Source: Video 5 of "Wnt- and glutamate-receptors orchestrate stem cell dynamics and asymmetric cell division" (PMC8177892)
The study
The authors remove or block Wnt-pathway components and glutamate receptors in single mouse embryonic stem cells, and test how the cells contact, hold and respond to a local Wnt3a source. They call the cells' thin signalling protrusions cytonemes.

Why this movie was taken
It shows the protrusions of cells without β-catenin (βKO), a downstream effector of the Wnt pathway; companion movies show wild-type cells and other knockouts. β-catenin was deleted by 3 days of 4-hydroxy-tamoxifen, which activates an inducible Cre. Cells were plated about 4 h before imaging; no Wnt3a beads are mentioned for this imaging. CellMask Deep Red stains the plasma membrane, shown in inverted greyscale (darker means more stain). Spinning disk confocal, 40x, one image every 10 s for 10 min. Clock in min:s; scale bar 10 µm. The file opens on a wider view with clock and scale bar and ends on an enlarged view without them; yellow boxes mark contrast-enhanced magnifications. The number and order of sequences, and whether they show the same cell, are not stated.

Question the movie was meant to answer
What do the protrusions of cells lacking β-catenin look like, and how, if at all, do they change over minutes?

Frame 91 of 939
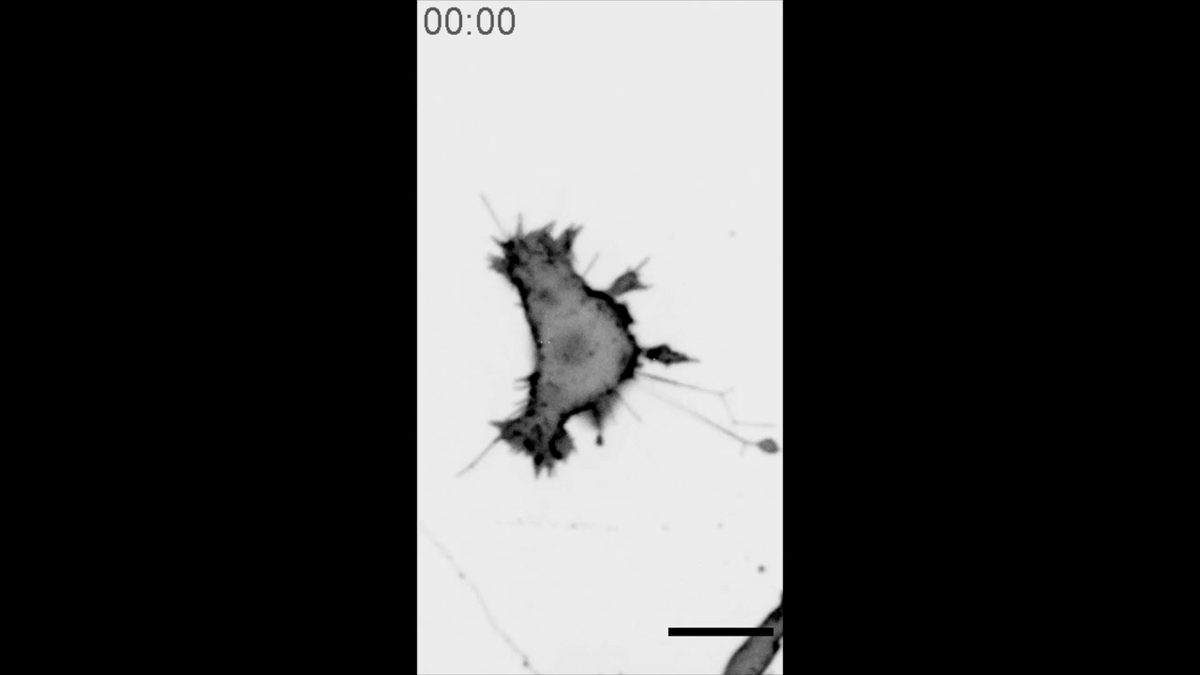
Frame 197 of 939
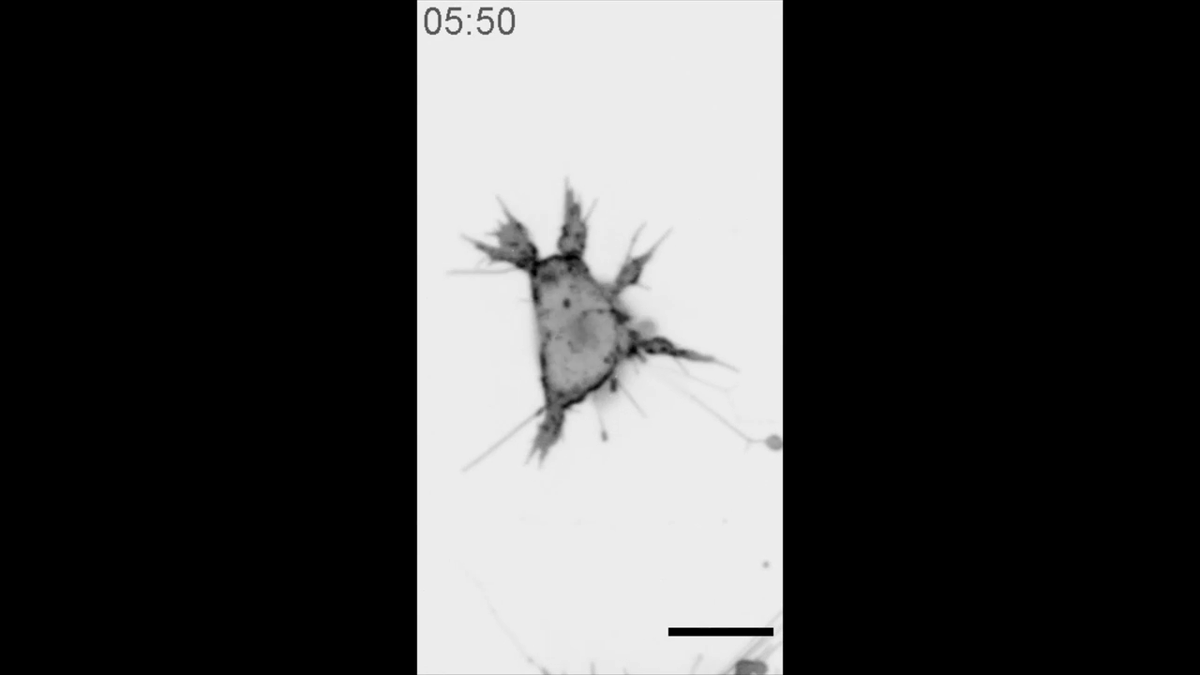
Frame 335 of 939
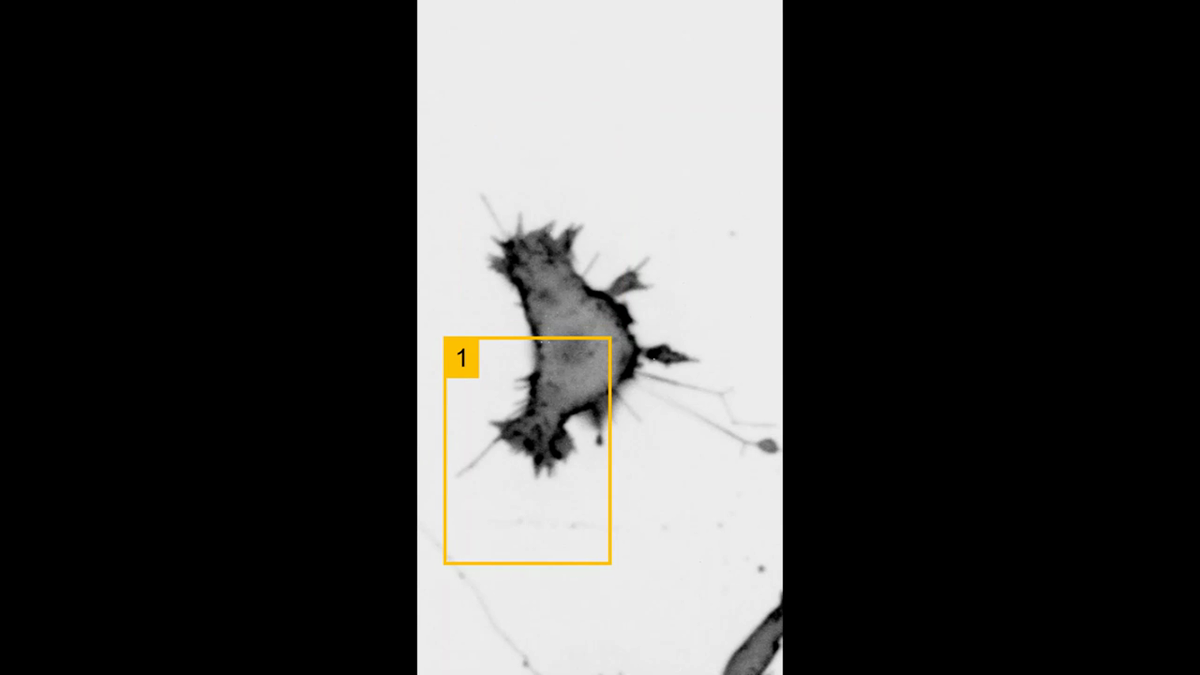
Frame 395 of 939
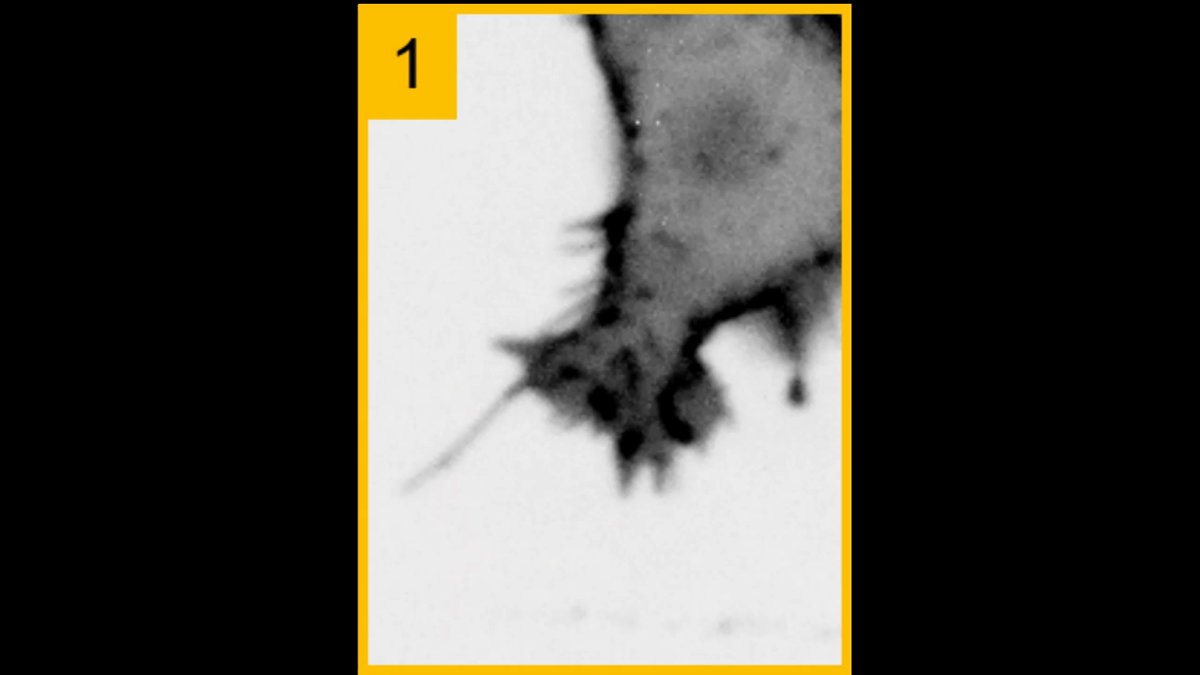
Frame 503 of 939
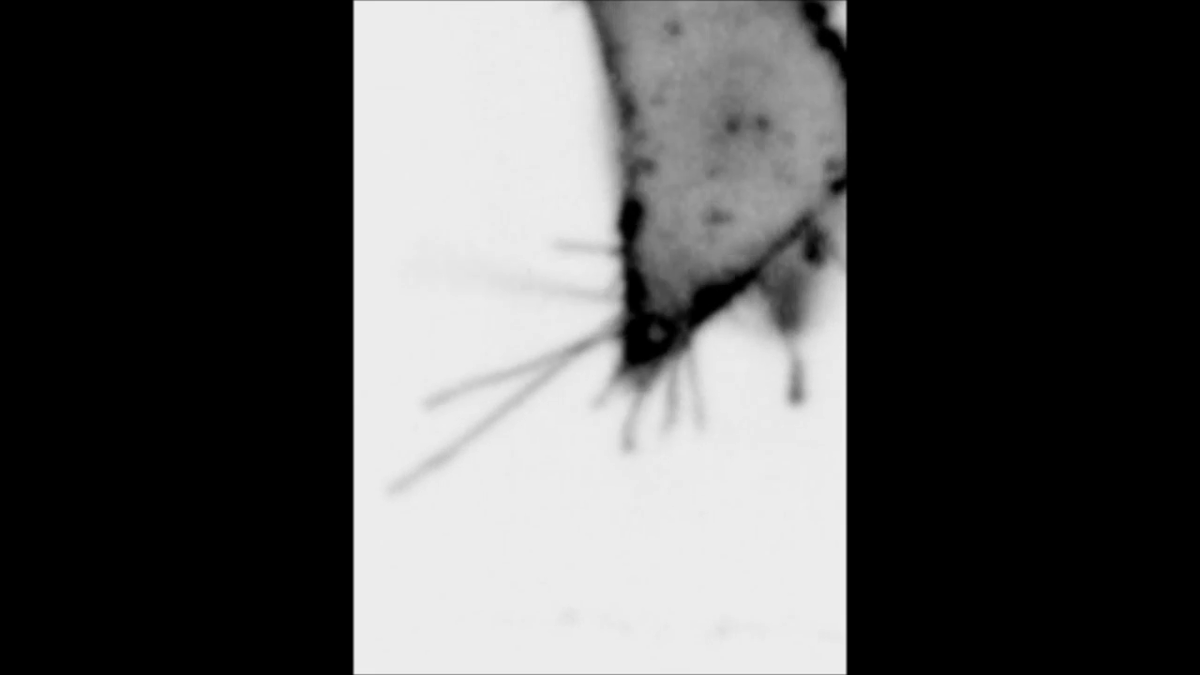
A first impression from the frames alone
Thin curved lines appear inside the cell body in the second half. Seen: from about 5:20, dark curvilinear lines cross the body. They form a loose network near the convex side at 6:40 and one longer line toward the base of the stalked extension at 8:00-9:20. They are not evident in the sampled frames before about 4:00, and the notes describe only puncta and the patch. Inference: they may be tubular endosomes, long invaginations of the plasma membrane, wrinkles in the basal or upper membrane, or fibres the cell has spread over. They appear around the time the nearby dense rim loosens, so surplus edge membrane may be stored as folds or tubules.

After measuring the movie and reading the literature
A thin membrane line appears inside one cell
In the one filmed stem cell lacking β-catenin, a thin stained line a few micrometres long appears inside the body at about 4 minutes, and a line at the same place is seen again to the end; whether it is a membrane tube, a surface fold or a stained internal compartment was not tested.

What the line is cannot be decided here: there is one βKO cell, one optical plane, no surface quench and no marker. What follows separates what was seen from what is guessed.

Seen, in 1 of 1 cell: a thin line appears inside the shrinking body. It is hinted at 3:40, clear from 4:10 to 6:30, and runs from the convex margin toward the central patch. The area is then disturbed, and a curved line lies at the same place from 7:20 to 10:00. Whether it is the same object is not shown.

An oriented filter that rejects isolated dots passed threshold in 0 of 22 images before 3:40, 16 of 18 up to 6:30 and 21 of 21 later. Against that, other interior windows also rose (18%, 56%, 76% of images), the window was picked after seeing the line, and five images after onset did not beat the best other window. The line still exceeded that window in 16 of 18 and 18 of 21. Its measured length overlaps the null and its width, 0.33-0.62 µm, is at the resolution limit, so neither shows a tube.

Gross defocus is unlikely, since an external filopodium keeps its width, but a small axial shift is not excluded. That filopodium fades while the line shows no downward trend in contrast.

The network is weaker. Linear signal rises from 1.8% to 10.6% of the masked interior, but puncta rows and the breaking rim contribute, other cells score as high, and an earlier ridge measure fell rather than rose.

The proposed cause is untested. The main line precedes the bleb and the rim loosening; only the network coincides with loosening. Shrinkage precedes the line (16-20% of segmented area), yet a similar area low at 2:30 had no line. Compression can fold adherent-cell membrane into tubules, and βKO stem cells have low membrane tension, so a margin-anchored tubule or fold leads at about 45%. A stained tubular endosome (25%) or a surface ridge or fibre (22%) remains open.

No equivalent was seen in 5 of 5 companion movies by eye, but on noisier sampled frames, so nothing follows for genotype.

The searched text and Figure 1 do not report the lines; Figure 1-figure supplement 2 and Figure 2 were not opened. Membrane tubules after area loss are known (PMC4490354). What remains is a single unprompted event in one cell: low interest, worth a z-stack and a quench.

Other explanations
1) Tubular endosome stained by dye uptake, about 25%. For: puncta at its end, puncta increase with time, imaging straight after a 15 min stain, linear signal rising in all windows. Against: outer end appears to meet the rim; near-straight for about 2 min. No marker.
2) Ridge or filopodium on the upper or lower surface, or a fibre under the cell, about 22%. For: same apparent width as filopodia; parallel short inward lines at 4:30. Against: does not fade like the external filopodium; margin not seen advancing over a fibre there. No z data.
3) Small axial shift bringing an existing structure into the single plane, about 5%. For: cannot be excluded, and linear signal rises everywhere. Against: stable filopodium width, abrupt local onset. A pure display artefact is unlikely because the measure is contrast-normalised.
4) Mitochondrion or nuclear-envelope fold, about 3%: no evidence for, no marker against.

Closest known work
Nearest opened: PMC4490354 (passages read): releasing stretch compresses adherent cells' membrane into reservoirs and, above 12% stretch, tubules. Same: tubules after area loss. Differs: imposed strain, surface location shown, reservoirs resorbed in about 2 min, not ESCs. The line here is clear for about 2.3 min before continuity becomes uncertain, so lifetime does not separate the two.
PMC7875115 (passages read): βKO ESCs have lower pERM and membrane tension; lower tension in early differentiation promotes endocytosis. Same genotype; no tubules in the passages read.
PMC7132109 (passages read): βKO cells rounder with more, shorter cytonemes; no internal tubules in the passages read.
Not opened, search openings only: PMC3753550 (tubular invaginations as protrusions retract in Drosophila), PMC8113518 and PMC8219167 (tubular recycling endosomes).
Left as new: only that such a line appears unprompted in one βKO ESC.

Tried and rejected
Hessian ridge density was dominated by the rim and showed no late rise (it fell). The oriented filter without rim masking found mainly the rim. Fixed-position fibre profiles failed because the fibres move; replaced by automatic finding. The first cross-movie run returned nothing; the rerun was non-specific and segmented background in at least one displayed Video 7 frame, so its numbers are not controls. A six-minute lifetime for one object was dropped because continuity at 6:40-7:30 is not shown.

